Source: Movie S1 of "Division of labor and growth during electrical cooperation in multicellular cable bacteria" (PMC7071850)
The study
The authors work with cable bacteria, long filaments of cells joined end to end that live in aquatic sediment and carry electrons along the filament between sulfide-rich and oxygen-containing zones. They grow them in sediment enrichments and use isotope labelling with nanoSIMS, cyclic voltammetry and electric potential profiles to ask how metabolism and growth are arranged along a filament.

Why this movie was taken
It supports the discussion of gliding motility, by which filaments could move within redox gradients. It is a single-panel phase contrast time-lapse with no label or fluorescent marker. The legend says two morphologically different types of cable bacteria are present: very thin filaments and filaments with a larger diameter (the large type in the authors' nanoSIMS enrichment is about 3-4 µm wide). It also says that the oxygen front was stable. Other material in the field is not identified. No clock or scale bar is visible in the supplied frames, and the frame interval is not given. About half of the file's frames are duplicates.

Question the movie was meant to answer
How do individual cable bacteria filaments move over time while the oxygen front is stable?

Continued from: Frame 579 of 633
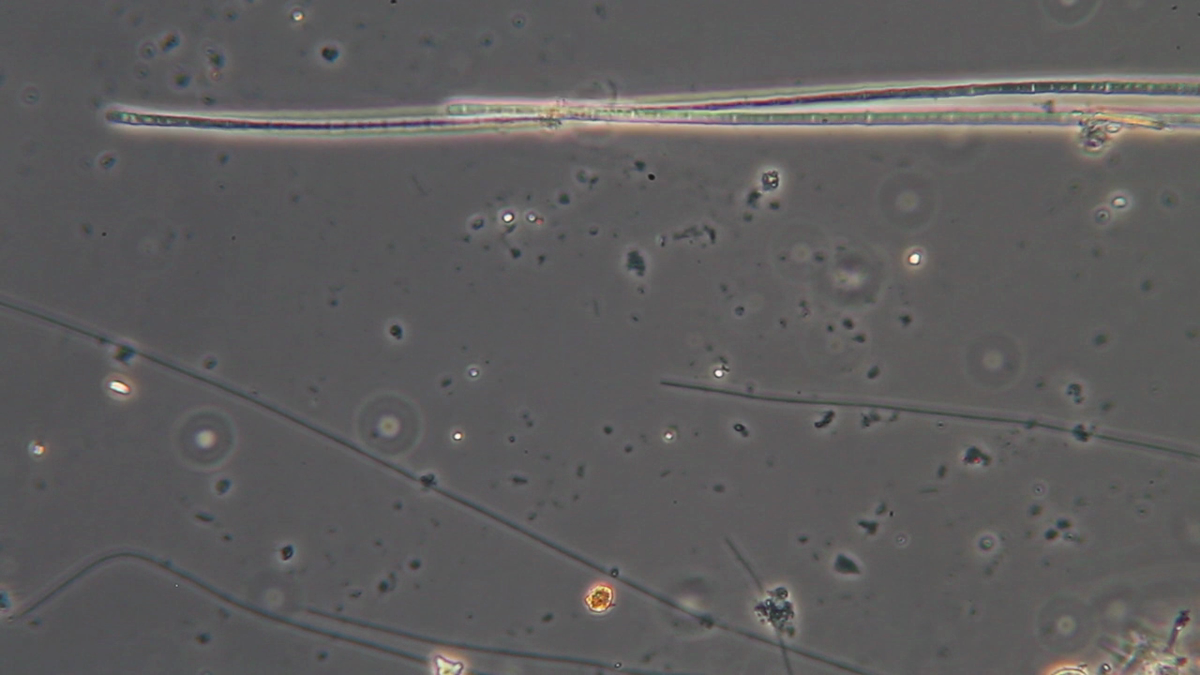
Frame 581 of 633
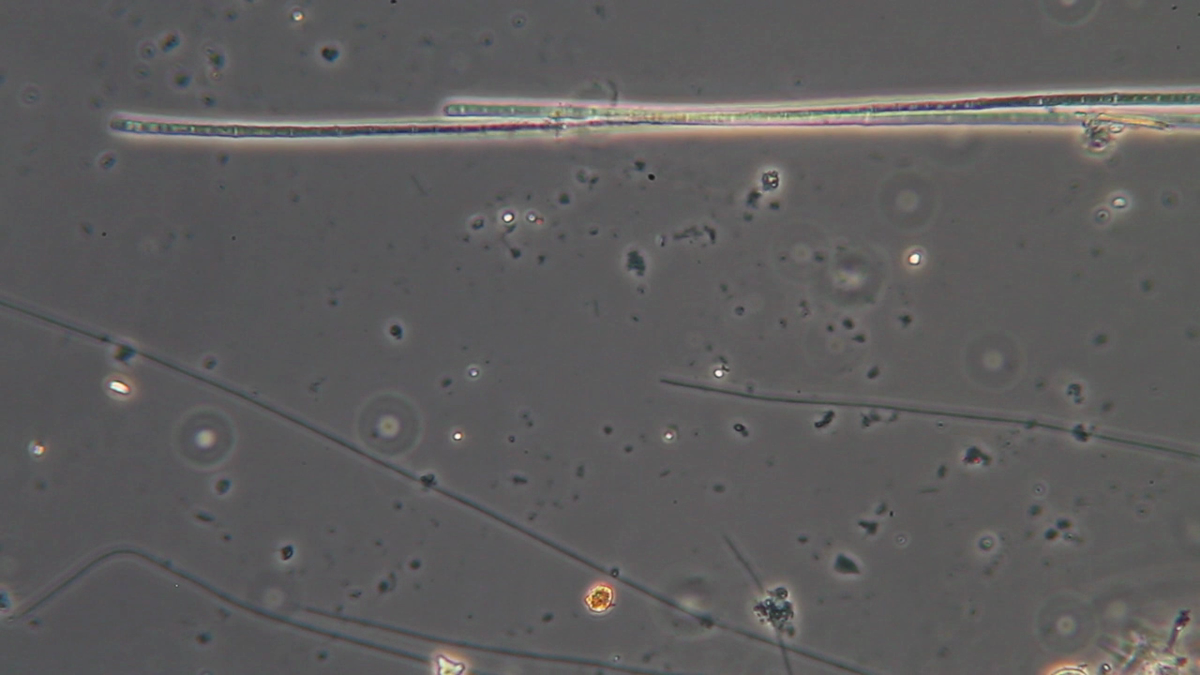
The upper large filament is still settling sideways after its recoil, closing most of the gap between the two shafts so that it overlies its neighbour along a longer stretch. Its tip slips back only slightly, while the shaft farther back shifts sideways at least as far as the tip, so the visible chain is moving across almost as a whole rather than swinging about a held rear. Gliding runs lengthwise, so this is probably leftover elastic strain relaxing through a loosely attached chain, or a continued pull from its unseen part. Its debris clump shifts a little with it.

The front sharpens, so it has probably settled closer to the focal plane. The lower filament's tip and bright marks barely move beneath it, which again suggests little mechanical coupling at the crossing.

The arched thin filament keeps its newly opened shape, so its release has lasted; the other thin filaments barely change.

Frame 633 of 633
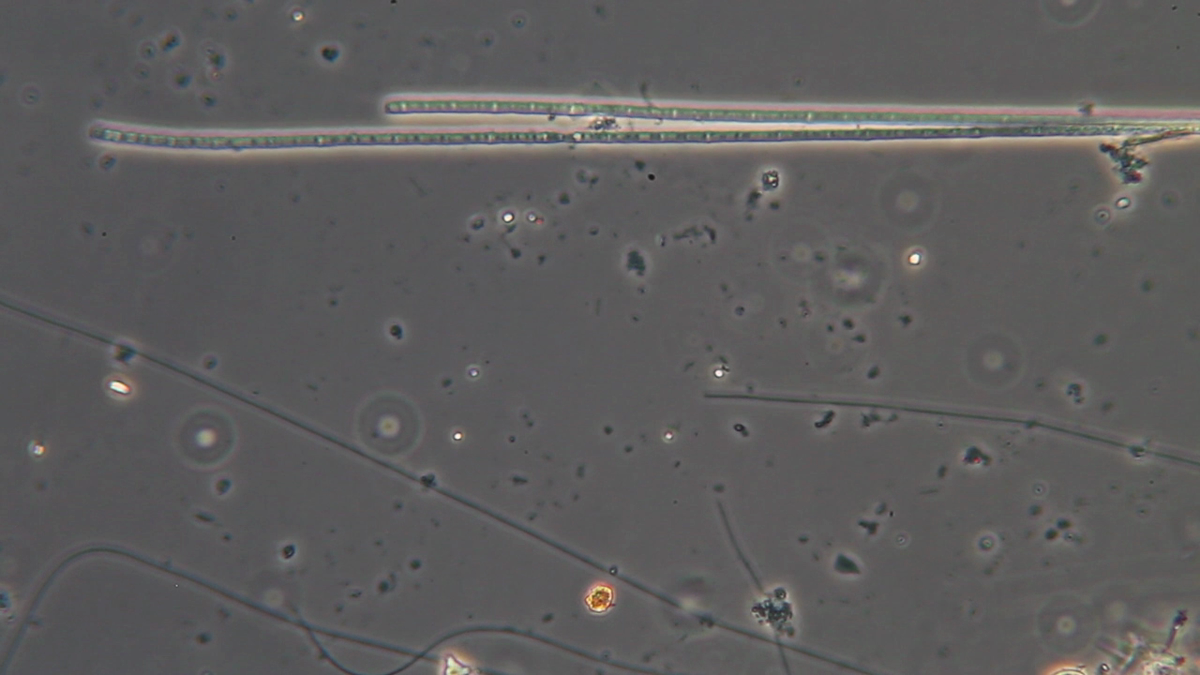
Both large filaments now glide forward together, the lower one about three times as far as its recoiled neighbour, so propulsion survived the recoil. They also uncross: the neighbour's shaft keeps settling sideways, and their overlap shifts rearward toward the unseen parts, probably through elastic relaxation. Debris on both creeps backward as the chains advance, supporting transport by the filaments' own secreted slime.

The snagged thin filament recoils again in one short step, its tip and an attached speck jumping back by similar distances. Its tip then slowly advances while the speck stays behind, again suggesting slime that grips during fast motion but yields to slow gliding.

The short thin filament's front is held beside the arched filament while its shaft abruptly buckles into an S, probably as cells behind push length forward. The arch also keeps deepening, and the thin filament crossing the long one advances. Under a reportedly stable oxygen front, the movie shows individually timed gliding, reversal and stick-release in both types, but not what steers them.

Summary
Each cable bacterium is a chain of joined cells that glides lengthwise as one unit: marks along the large filaments move with the tip. Propulsion is probably spread along the chain, since thin filaments buckle behind held or slowed fronts (frames 217–233, 281, 515, 633). No interval is given, so times are frame numbers.

The lower large filament glided forward from the start, and the upper one, nearly still at first, matched its rate by frame 241. The lower one slowed to a standstill at 321–351, snapped back about two and a half filament widths by 353, and kept withdrawing until it stopped near 549 and turned forward by 559. The upper one glided forward but twice slowed to a creep or near stop and then recoiled, about seven widths at 489–491 and ten at 575–577; it was gliding again by 633. A thin filament was apparently towed by the lower large one and jumped free by 137; it buckled and snapped straight by 237, and jumped backward at 483 and again after 591. Such jumps probably release stored elastic strain. A swimmer, probably a protist, visited at 247–269 and a similar one at 369–452; its wake may have deflected one thin filament at 373. Another passed at 515–541.

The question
The movie answers partly. It shows clearly that individual filaments of both types move on their own schedules: steady gliding (1–241), sudden reversal (353), opposite directions side by side (361–547), reversal without recoil (549–559), buckling (217–233, 281, 515, 633) and abrupt recoil (137, 237, 491, 539, 577). Stationary particles rule out bulk flow as the general cause. If the front was stable, as reported, a shifting front is not needed for these movements. However, the front and oxygen levels are not visible, so whether the filaments sense or follow the gradient remains open. Without an interval or scale bar, speeds cannot be given, and many filaments extend out of view, where pulls may arise.

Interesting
1. Debris moves along the filaments rather than simply riding on them. A clump on the lower chain advanced about twice as far as the chain (217–239). One that landed on the upper chain by 405 went backward past stationary particles while the chain glided forward, without visible contact with the neighbour, yet jumped with the chain during recoil (491, 577). A moving slime or adhesin layer could yield slowly but grip during fast motion. In gliding cyanobacteria, slime instead appears to form a tube that stays put as the filament moves [PMC12286601]. High confidence in the movement, moderate in the cause. Test: track beads on isolated filaments with lectin-stained slime.

2. Filaments of both types recoil suddenly (137, 353, 483, 491, 539, 577), and the large ones slow to a creep or stop beforehand. Cells probably keep pushing or pulling against held regions, storing elastic energy that might help free filaments in sediment or risk breaking them. In gliding cyanobacteria, filaments meeting an obstacle also buckle under their own propulsion [PMC11178357]. High confidence in the jumps, moderate in the cause. Test: high-speed imaging of whole filaments, with micropipette holds and calibrated bending stiffness.

3. The lower large filament reversed twice in different ways, with a stall and snap at 353 and a stop and restart near 549, while its close neighbour did not turn with it. Cells along one chain may coordinate direction through a shared signal, perhaps electrical, chemical or mechanical; in gliding cyanobacteria cells stay coordinated through a reversal [PMC12286601]. Reversal is fairly certain, coordination speculative; an unseen pull could mimic it. Test: image entire filaments with oxygen and sulfide mapping, record reversal intervals, then cut filaments by laser and see whether the pieces still reverse together.

